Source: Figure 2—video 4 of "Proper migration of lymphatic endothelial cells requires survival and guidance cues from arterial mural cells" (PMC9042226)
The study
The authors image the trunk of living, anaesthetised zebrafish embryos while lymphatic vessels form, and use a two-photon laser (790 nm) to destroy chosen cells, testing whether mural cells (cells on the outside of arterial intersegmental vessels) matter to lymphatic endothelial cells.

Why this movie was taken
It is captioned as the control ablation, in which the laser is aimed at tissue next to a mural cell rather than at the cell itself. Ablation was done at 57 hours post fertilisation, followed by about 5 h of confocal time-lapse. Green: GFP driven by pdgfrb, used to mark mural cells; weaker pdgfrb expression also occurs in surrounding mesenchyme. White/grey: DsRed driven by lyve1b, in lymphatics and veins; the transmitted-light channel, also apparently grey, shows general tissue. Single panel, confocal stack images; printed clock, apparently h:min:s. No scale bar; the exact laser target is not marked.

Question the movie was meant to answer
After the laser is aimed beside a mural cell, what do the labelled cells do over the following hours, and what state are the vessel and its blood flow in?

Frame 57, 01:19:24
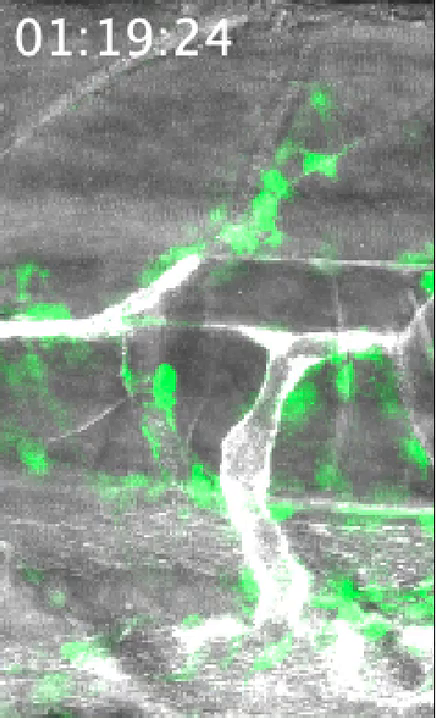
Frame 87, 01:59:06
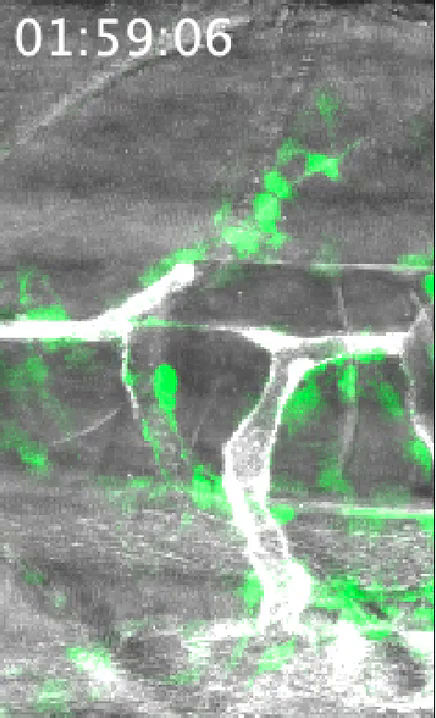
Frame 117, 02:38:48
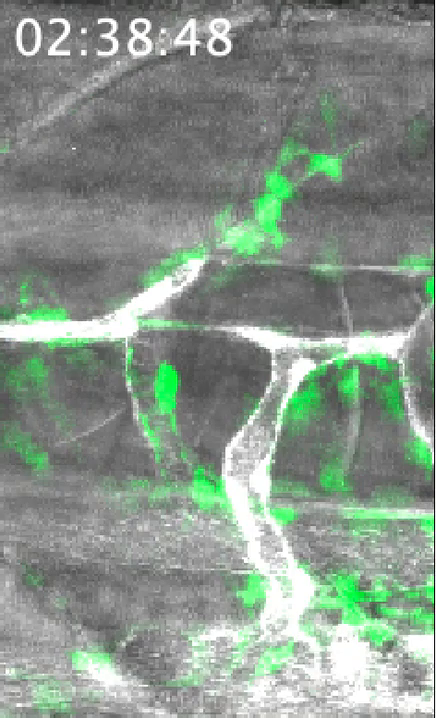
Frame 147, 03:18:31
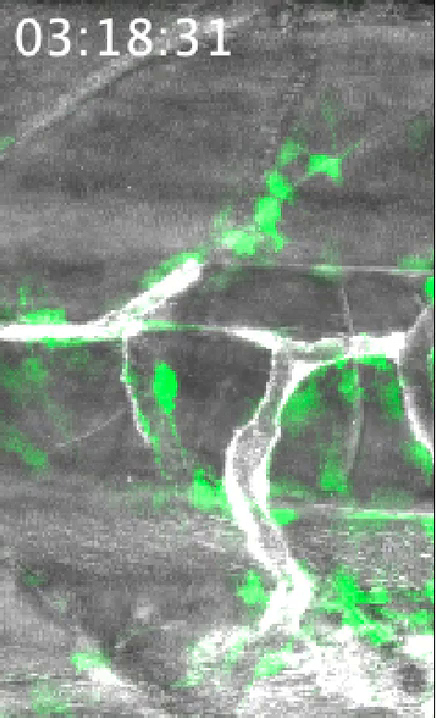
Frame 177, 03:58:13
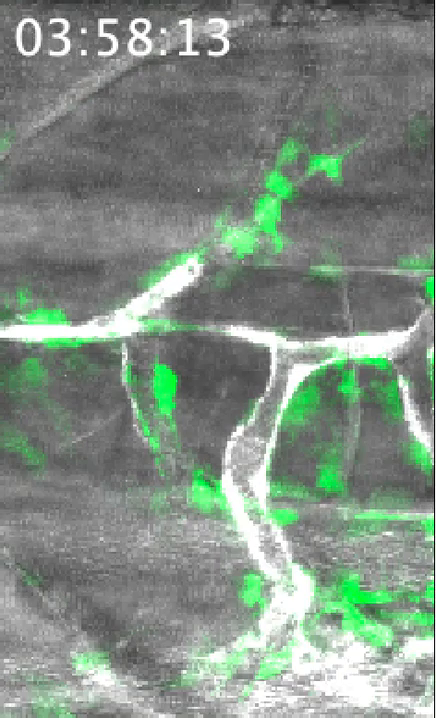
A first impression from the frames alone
One lymphatic strand stalls dorsally while it extends a ventral branch beside surviving mural cells. Seen: the dorsal tip changes shape but makes almost no net advance, whereas a lyve1b-positive process becomes traceable down the arterial flank, mainly between 01:19 and 02:38, then levels off short of the aorta. Known from other work: lymphatic cells use arteries and mural-associated cues. Inference: the cells can still move, and lymphatic material may be redirected toward the side with mural support. The timing could also be ordinary development.

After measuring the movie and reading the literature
Lymphatic sprout stalls upward while growing downward
In one zebrafish embryo that the paper's figures list as having lost upper-artery support cells, a lymphatic sprout stopped climbing for five hours while a thin process from its base grew about 30 micrometres down the artery; undamaged segments also make such a process, and nothing shows that growth was redirected.

What cannot be tested comes first: with one embryo, no pre-ablation stack and no labelled lymphatic nuclei, the cause of the stall and any transfer of cells between arms are open.

Parachordal lymphatic cells leave the horizontal myoseptum upward, to build the dorsal lymphatic, or downward, toward the thoracic duct, mostly along arteries. The first reader saw one strand stall upward while a process grew downward, and suggested redirection toward surviving mural cells.

The observation holds in 1 of 1 segment, in two renderings. In video 4 a lyve1b-positive front on the artery's lower flank goes from at most 22 px before 01:20 to about 75 px by 01:30-02:00 and 100 px by 02:48, then levels off; a decoy stays at zero. In Fig. 2-video 2, the same embryo, red on the path rises about tenfold while green stays flat. Final length is about 30 um. Faint red was already there by about 50 min, so part of this is brightening. The dorsal tip stays within about 3 um, against 23-30 um of advance in the paper's control. A brightness threshold on video 4's dorsal tip gave erratic values that I do not trust.

What kind of segment this is matters more. Video 4 is captioned control, but Fig. 2F and Fig. 2-supp 2A print this segment as 'Ablated'. Image matching pairs video 2 (ablation) with video 4, and video 1 (control) with video 3, at 3 of 3 time points. Faint GFP on the upper artery falls from 21.5 to 4.2 while neighbouring dorsal cells and the ventral mural body do not fade; in video 3 it rises. Video 2 shows a weaker loss, and bright green cells remain dorsally. The captions of videos 3 and 4 appear to be swapped, so the dorsal stall is the paper's own result (Fig. 2H).

The ventral process runs beside a surviving mural cell, so the cells could still extend; that half of the interpretation is supported. Redirection is not. The dorsal tip was still about 70 min before ventral growth, and segments without mural ablation made a ventral arm in 3 of 3 examined, before the dorsal arm in 2 of 3. Fig. 1E shows the same. Automatic tracking could not confirm the order in Fig. 1-video 4, so it rests on viewed frames.

The best reading is a local stall above and ordinary growth below. Nearest opened papers are the source and PMC8205915; what is left is a remark on one segment. Ablating dorsal or ventral mural cells separately, with labelled nuclei, would test it.

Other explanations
Redirection toward the side with mural support (about 12%). For: shared base, stalled dorsal arm, surviving ventral mural cell. Against: dorsal tip already still about 70 min before ventral growth; ventral arms in 3 of 3 segments without mural ablation. Not tested: transfer of cells or material, and whether ventral growth is faster than normal.

Pre-existing faint process that brightens or enters the projected depth (about 12% as the whole explanation). For: faint red reaches about 35 px at loose thresholds by about 50 min. Against: the thresholded front advances in both renderings while green is flat. Not excluded: original z-slices are not available.

Laser damage stalls the dorsal arm independently of mural cells (about 6%). Against: the paper's control moves 23-30 um, and the paper reports blood flow intact; I did not measure flow. In Fig. 2-supp 3, which destroys the artery by laser, lymphatic cells still advanced. Not excluded for this segment.

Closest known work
PMC9042226 (source, opened): same embryo; dorsal stall reported and plotted, ventral extension visible in Fig. 2F, not discussed in what I read. PMC8205915 (opened, passages): parachordal cells migrate ventrally or dorsally to form the thoracic duct and dorsal vessel; same ordinary behaviour, no mural ablation. PMC6397306 (search abstract only, not opened): same spread, in a model. Bussmann 2010 and Cha 2012 (known only from the source's citations, not opened): arteries and Cxcl12b guide these cells. Left as new: only the remark that one ablated segment's ventral arm lengthened while its dorsal arm stood still.

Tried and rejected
Bleed-through: rejected, green flat while red rises. Drift: registered; decoys near 0. Bleaching as the cause of GFP loss: rejected, neighbouring green cells hold at 70-74 and the ventral body rises; my first, unregistered GFP reading (28 to 2.3) is replaced by the registered 21.5 to 4.2. Thresholded dorsal tip in video 4: discarded as unreliable, numbers reported. Automatic tip tracking in Fig. 1-video 4: too noisy. Movie as a true control: rejected from the figures.

